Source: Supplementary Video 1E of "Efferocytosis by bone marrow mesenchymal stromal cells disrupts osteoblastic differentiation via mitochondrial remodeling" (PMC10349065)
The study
The authors ask whether bone marrow mesenchymal stromal cells, which can give rise to bone-forming osteoblasts, can act as non-professional phagocytes for dying cells, and what effect this has on the stromal cells. They use flow cytometry, microscopy, RNA sequencing, metabolic measurements and differentiation assays.

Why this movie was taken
It accompanies the basic flow cytometry test of contact between the two cell types. ST2 cells, a mouse bone marrow stromal line, express mCherry throughout (red). Neutrophils from UBC-GFP mice (green) were aged overnight in culture to become end-stage, then added at 1:1; the co-culture is described as 24 h in 5% oxygen. No drug is mentioned. Single-panel confocal view, 20x/0.75 objective, apparently overlaid with transmitted light (grey). Scale bar 10 µm. Frame interval and start time are not stated, and no clock is visible in the frames seen. A separate video is a z-stack; this one appears to be the time series.

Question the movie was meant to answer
How do end-stage neutrophils and stromal cells interact over time, and does any neutrophil's position relative to a stromal cell change?

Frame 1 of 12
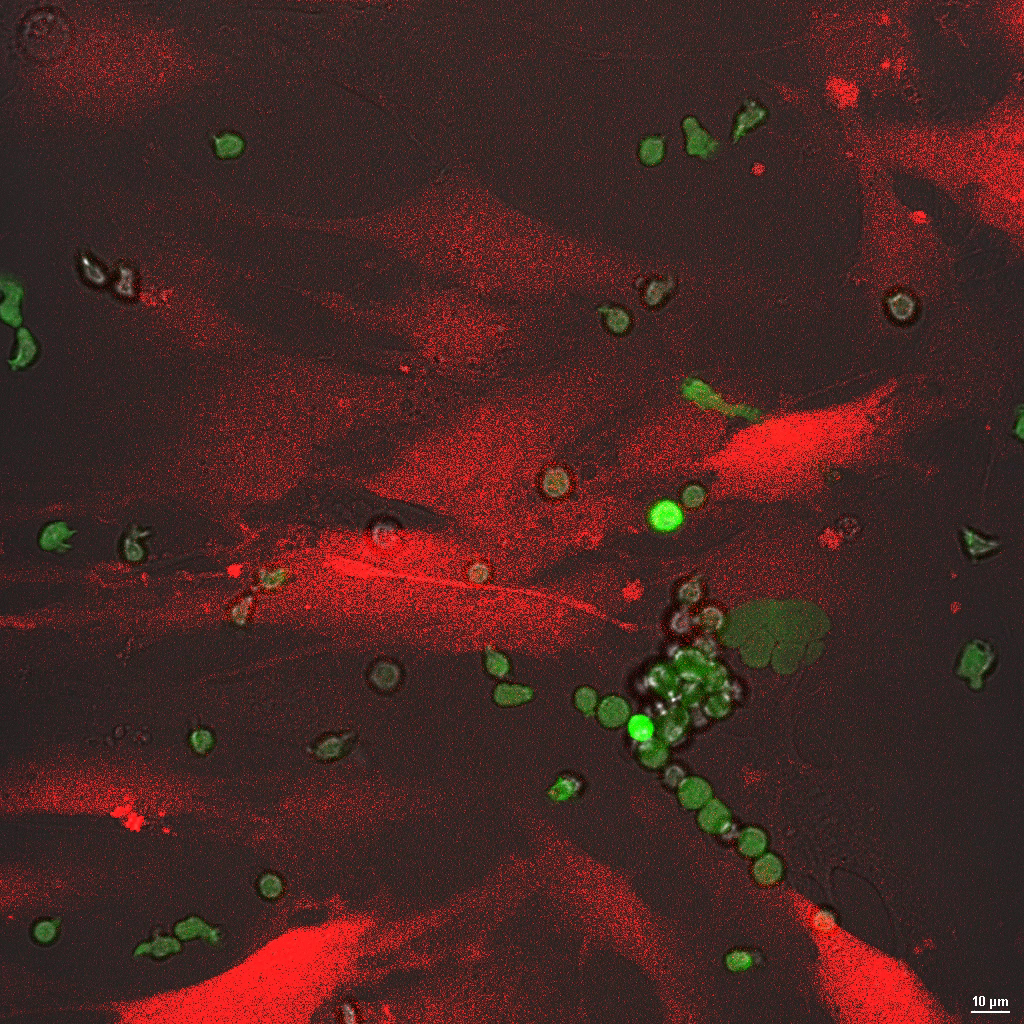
The system pairs bone marrow stromal cells with ageing neutrophils to ask whether a cell that normally supports marrow and can become bone can also clear the dying. Neutrophils are short-lived; in other tissues, apoptotic ones expose phosphatidylserine, which macrophages recognise and engulf by efferocytosis. Non-professional phagocytes can do this too, usually more slowly. Here the test is whether ST2 cells hold, move or internalise neutrophils.

The ST2 cells lie broad, flat and overlapping, with mCherry levels differing widely between cells, so a dim area can still be covered by stroma. The neutrophils, about 8 µm across, are a mixed population: some are smooth and round, compatible with late-stage or dying cells, while others are polarised or drawn out with tails, suggesting that their cytoskeleton still works. GFP also varies; the faintest refractile cells may have leaked it, though focus or expression could explain this.

Many neutrophils have gathered in a clump with a beaded chain running toward a bright stromal cell, probably along its edge or process. Beside the clump, a lobed GFP-positive patch lacks the refractile rim of its neighbours, so it may be neutrophils flattened beneath a stromal cell. Several neutrophils overlap mCherry, but one plane cannot separate attachment from engulfment.

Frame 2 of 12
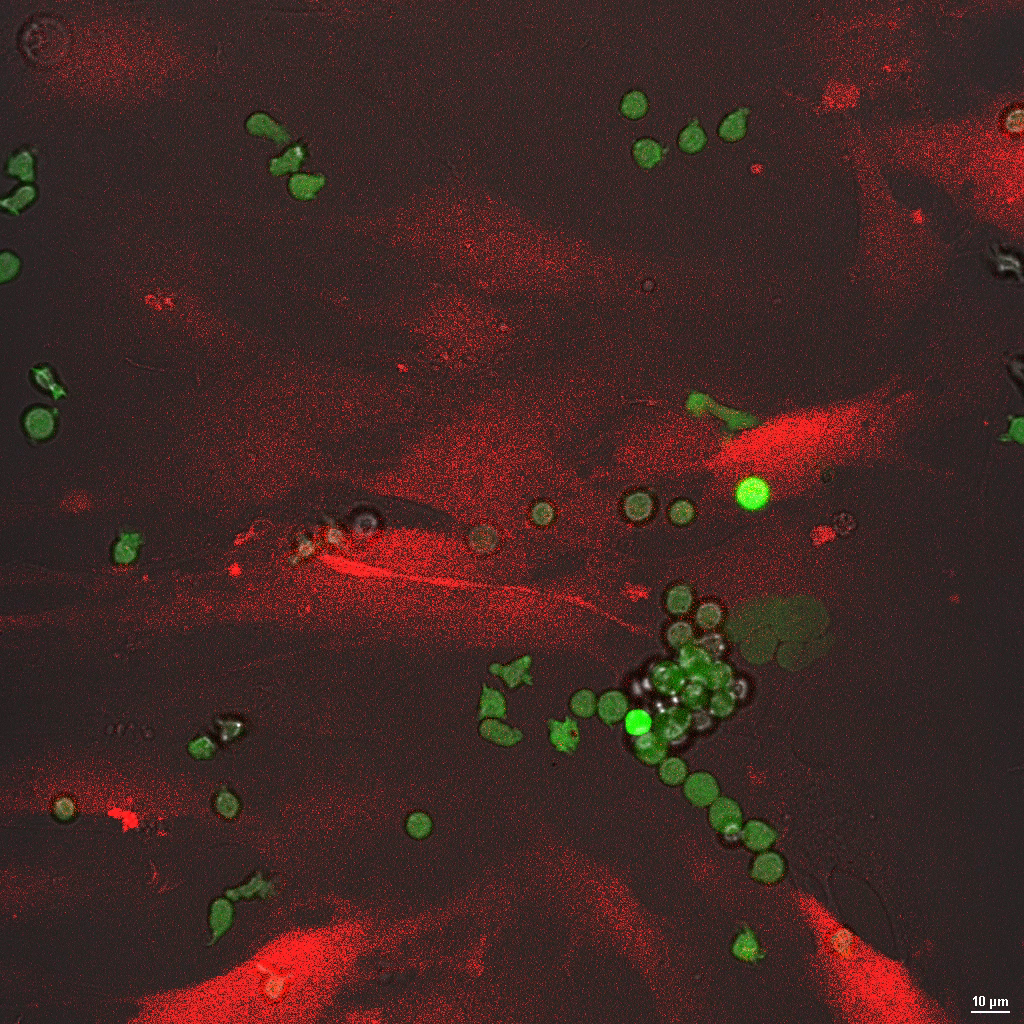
The neutrophils are behaving as two populations on a nearly stationary stromal layer. Unattached cells have redistributed widely and many change shape; three polarised ones now sit left of the clump, so some of these aged neutrophils probably still crawl using actin. The gaps are too large to trace most of them individually. The brightest free sphere, probably the same cell, has shifted about 20 µm to the edge of a bright ST2 cell while staying round, which fits passive drift or rolling better than crawling.

The clump core and beaded chain hold their places, suggesting adhesion to each other or to the stroma beneath. The lobed patch also persists, consistent with trapped, flattened neutrophils. Beside the bright ST2 cell, the elongated neutrophil stays put but becomes dumbbell-shaped, perhaps squeezing along or under the stromal margin. A neutrophil over the lower-right ST2 cell moves several micrometres yet still overlaps it. Contact is changing, but no engulfment is demonstrated.

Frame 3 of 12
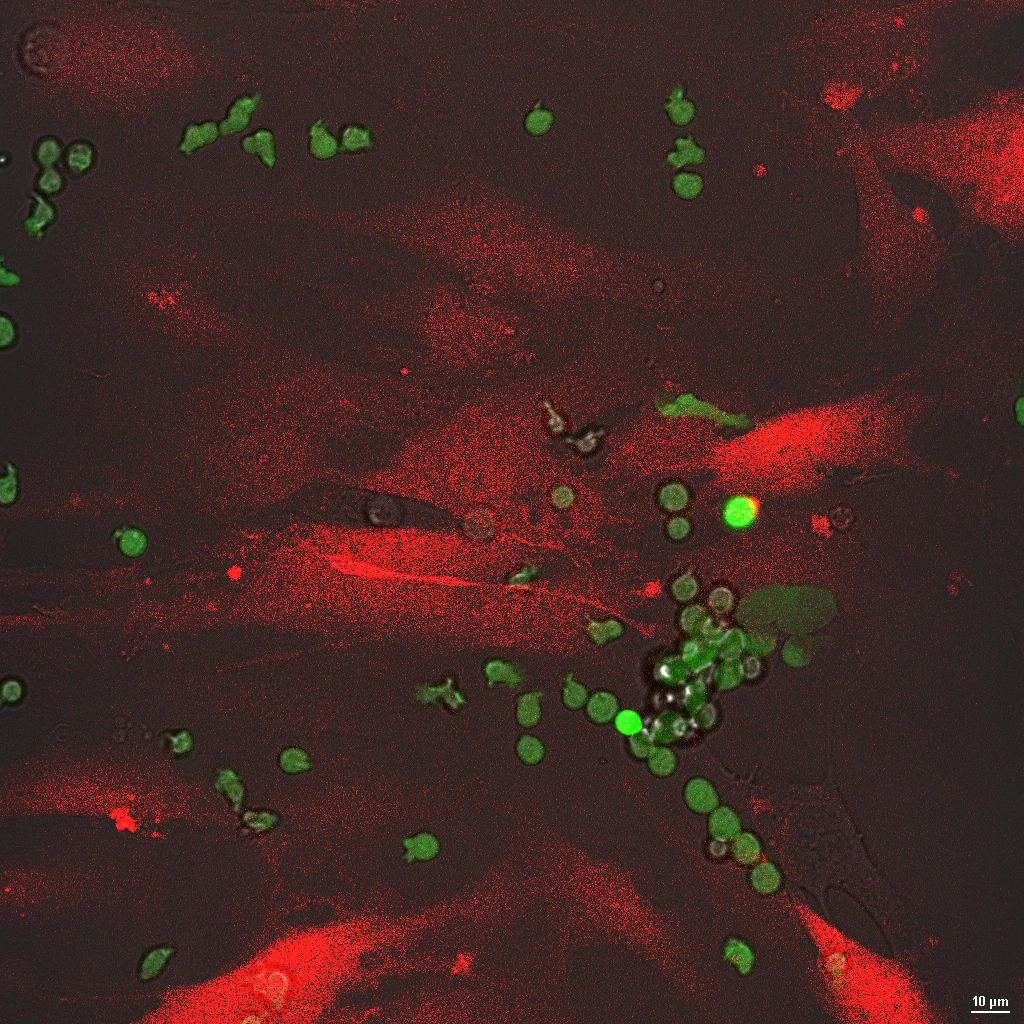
The neutrophils are now separating into cells that keep moving and cells held by each other or by the stroma. The lobed patch has reorganised, its several lobes merging into one smooth dim sheet, while two brighter neutrophil-like bodies now lie between it and the clump and along its border. Flattened neutrophils shifting, or slipping in or out beneath a thin stromal sheet, could explain this; actual fusion is not shown.

The elongated neutrophil by the bright ST2 cell changes from a dumbbell to a broad front with a tapering rear, extending several micrometres away from the stromal cell body. This polarity, without a refractile rim, suggests active crawling under or against the stroma rather than being swallowed.

The beaded chain opens a gap but its far members barely move, so adhesion to the stroma probably holds them. The very bright sphere gains an mCherry-positive cap, which may be stromal contact or movement between channel scans. Neutrophils still overlap the two lower ST2 cells, indicating persistent association, but their depth remains unresolved.

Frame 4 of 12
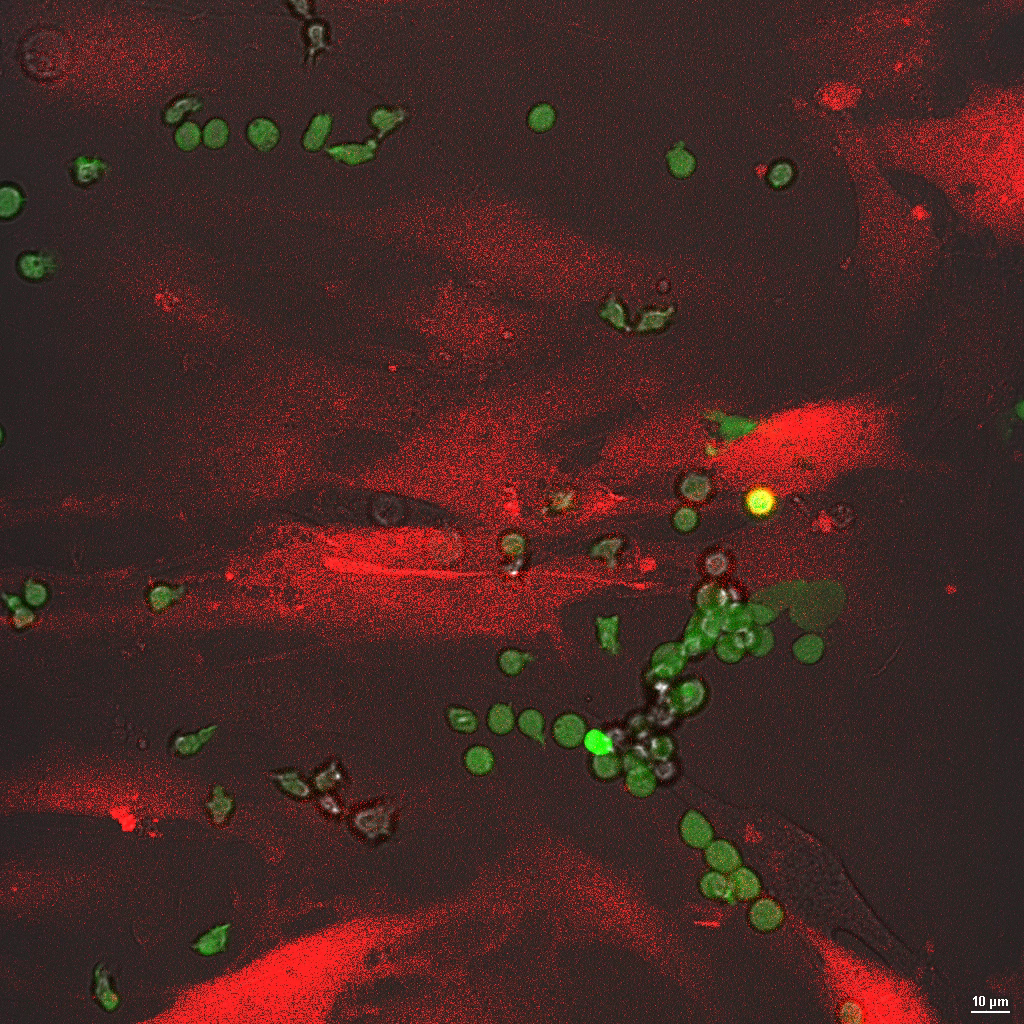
The stroma now appears to be carrying its attached neutrophils. The chain shifts about 9 µm away from the clump almost as a unit. The weakly labelled stromal cell beside it changes outline, a granule within it moves the same way, and the tip of the mCherry-bright cell at the chain's far end draws back about 10 µm in the same direction. This supports adhesion to one or both of these cells, whose shortening probably drags the chain. The clump stretches into two groups joined by a thin waist, so neutrophil–neutrophil contacts are yielding.

The neutrophil by the other bright ST2 cell has drawn its long front back into a compact wedge at the stromal margin, leaving small GFP-positive pieces. That fits retraction or fragmentation, not yet uptake.

The nearby bright sphere now carries mCherry-channel signal across its whole body, and its profile narrows from about 9 to 8 µm. Stromal wrapping with movement partly out of the plane could explain both, but so could condensation and autofluorescence of a dying cell. The equally GFP-bright neutrophil in the clump shows no such signal, so GFP bleed-through is unlikely. The sphere's further 6 µm shift argues against firm anchoring.

The neutrophil over the lower-left ST2 cell is gone, so that association was not persistent, as I suggested earlier.

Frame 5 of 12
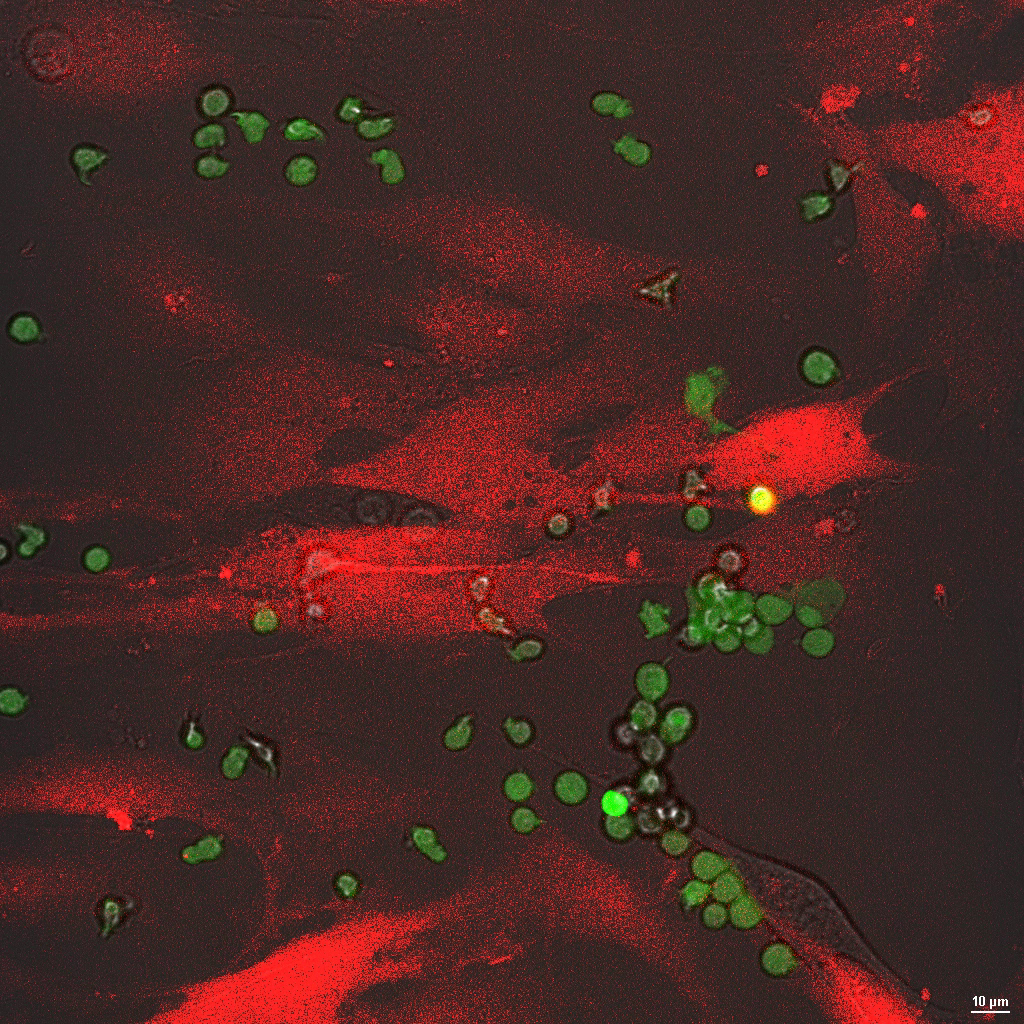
The stromal cell under the chain is now probably pulling the aggregate apart. Its weakly labelled body draws back and narrows, and the chain and lower clump move with it by about 12–16 µm, while the upper clump barely shifts. The waist between the groups breaks, leaving a fine strand. Such coordinated displacement of round cells favours traction through stromal adhesion over independent crawling, and it changes neutrophil position without requiring engulfment.

The neutrophil at the bright ST2 cell re-extends about 10 µm outward, with a broad front and a tail still at the stromal margin. Its earlier retraction was therefore probably part of a crawling cycle, not fragmentation. The doubly bright sphere now holds still beside that cell, so anchoring is more plausible than I judged before, though uptake remains unproven.

The smooth patch shrinks as discrete, rounder neutrophils occupy its former inner part, which fits flattened cells rounding up or slipping from beneath the stroma.

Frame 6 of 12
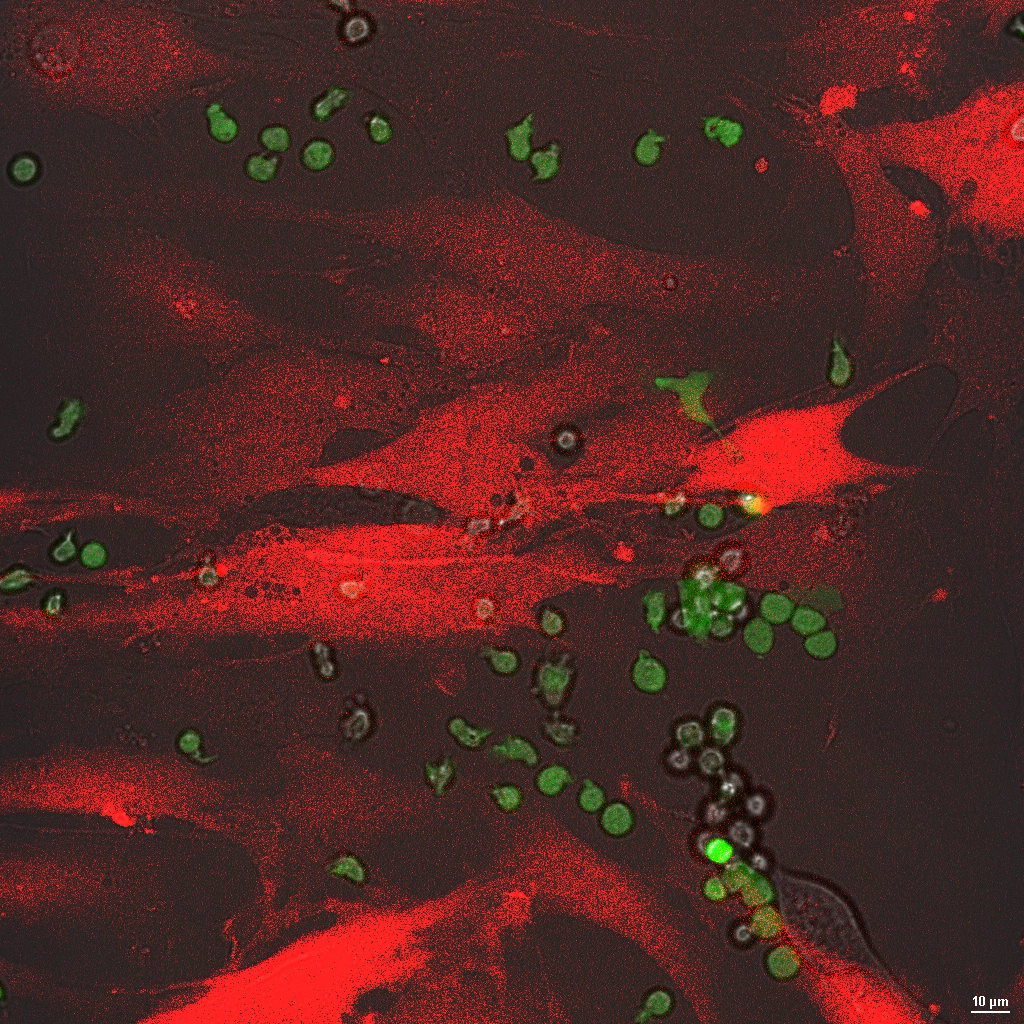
The weakly labelled stromal cell is contracting hard, and its neutrophils are dragged in with it. Its long extension toward the clump withdraws and its body becomes shorter and thicker. The brightest GFP neutrophil in the attached group travels about 30 µm toward that body, whereas the group's far end moves only about 12 µm, so the aggregate compacts. The lowest chain member barely moves and probably marks a firmer anchor. The large neutrophil at the top of this group is left behind, showing that its link to the others was weaker than its own hold on the layer beneath.

The doubly bright sphere beside the bright ST2 cell has lost most of its GFP and its round outline, leaving an irregular, mCherry-channel-positive remnant with a refractile granule. Rupture with GFP leakage fits, as does uptake with acid quenching of GFP, which mCherry resists better; focal drift could contribute.

The neighbouring neutrophil now spreads a branched front while its thin tail still overlaps the ST2 margin, so it remains motile.

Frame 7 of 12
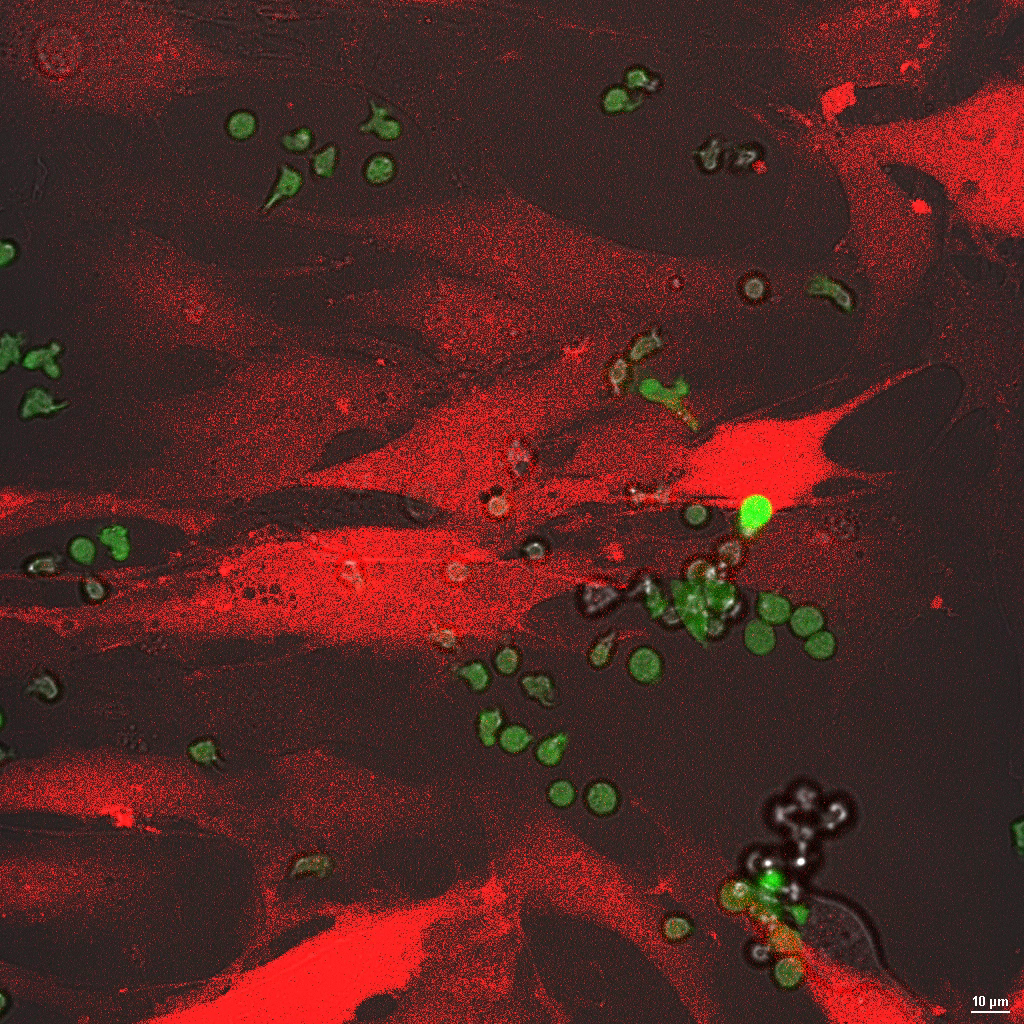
The weakly labelled stromal cell keeps contracting and now seems to be gathering its neutrophils into a pile. Its blunt end withdraws roughly 9 µm further, the upper members of the attached group travel nearly 30 µm toward it, and the lowest member shifts only about 3 µm. A thin mCherry-positive process from the bright cell next to it lies under the pile, so that cell may also hold or pull these neutrophils. The carried cells turn dark-rimmed and lose visible GFP, probably because they have been lifted above the confocal plane rather than killed.

A bright, teardrop-shaped GFP-positive neutrophil, about 8 by 11 µm, sits where I described a remnant beside the other bright ST2 cell. Unlike the remnant it has almost no mCherry signal, and a refractile granule marks its outer tip. Either the earlier neutrophil has come back into the plane, free of the stroma that may have covered it, or a new one has landed. Both weaken the apparent uptake, and the first also argues against rupture or quenching.

The neighbouring motile neutrophil has pulled its tail clear of the ST2 margin and thickened into lobes, so this contact was reversible. By the upper clump, four smooth neutrophils barely move while the last dim sheet disappears, and refractile neutrophils join the clump's opposite side.

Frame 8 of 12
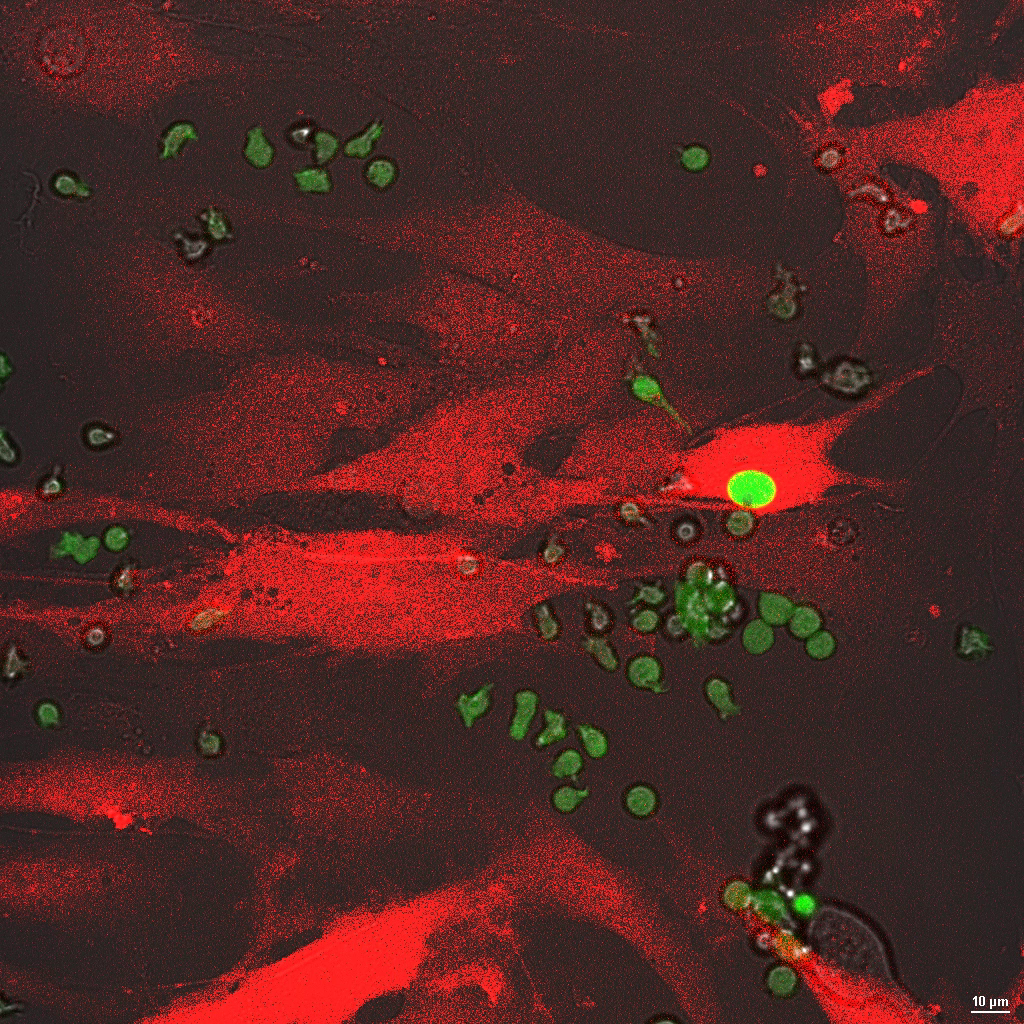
The bright ST2 cell now appears to be taking in the intensely GFP-positive neutrophil, the strongest sign of uptake so far. The sphere moves about 5 µm inward from the margin, widens from roughly 8 to 12 µm and becomes oval. mCherry borders it almost completely, while its interior shows little mCherry, as if it displaces stromal cytoplasm. Engulfment, probably by actin-driven membrane closing around it, would fit, but a deep indentation or squeezing beneath the cell could look the same in one plane. Its strong GFP gives no sign of digestion yet.

The neighbouring motile neutrophil rounds its body and draws out a thin tail, whose tip stays near the ST2 margin. The tail may therefore still be tethered, so I called that contact reversible too soon.

Contraction of the lower stromal cell has slowed, and its neutrophil pile mostly holds position. The four smooth neutrophils also stay put, while free cells keep changing shape and place.

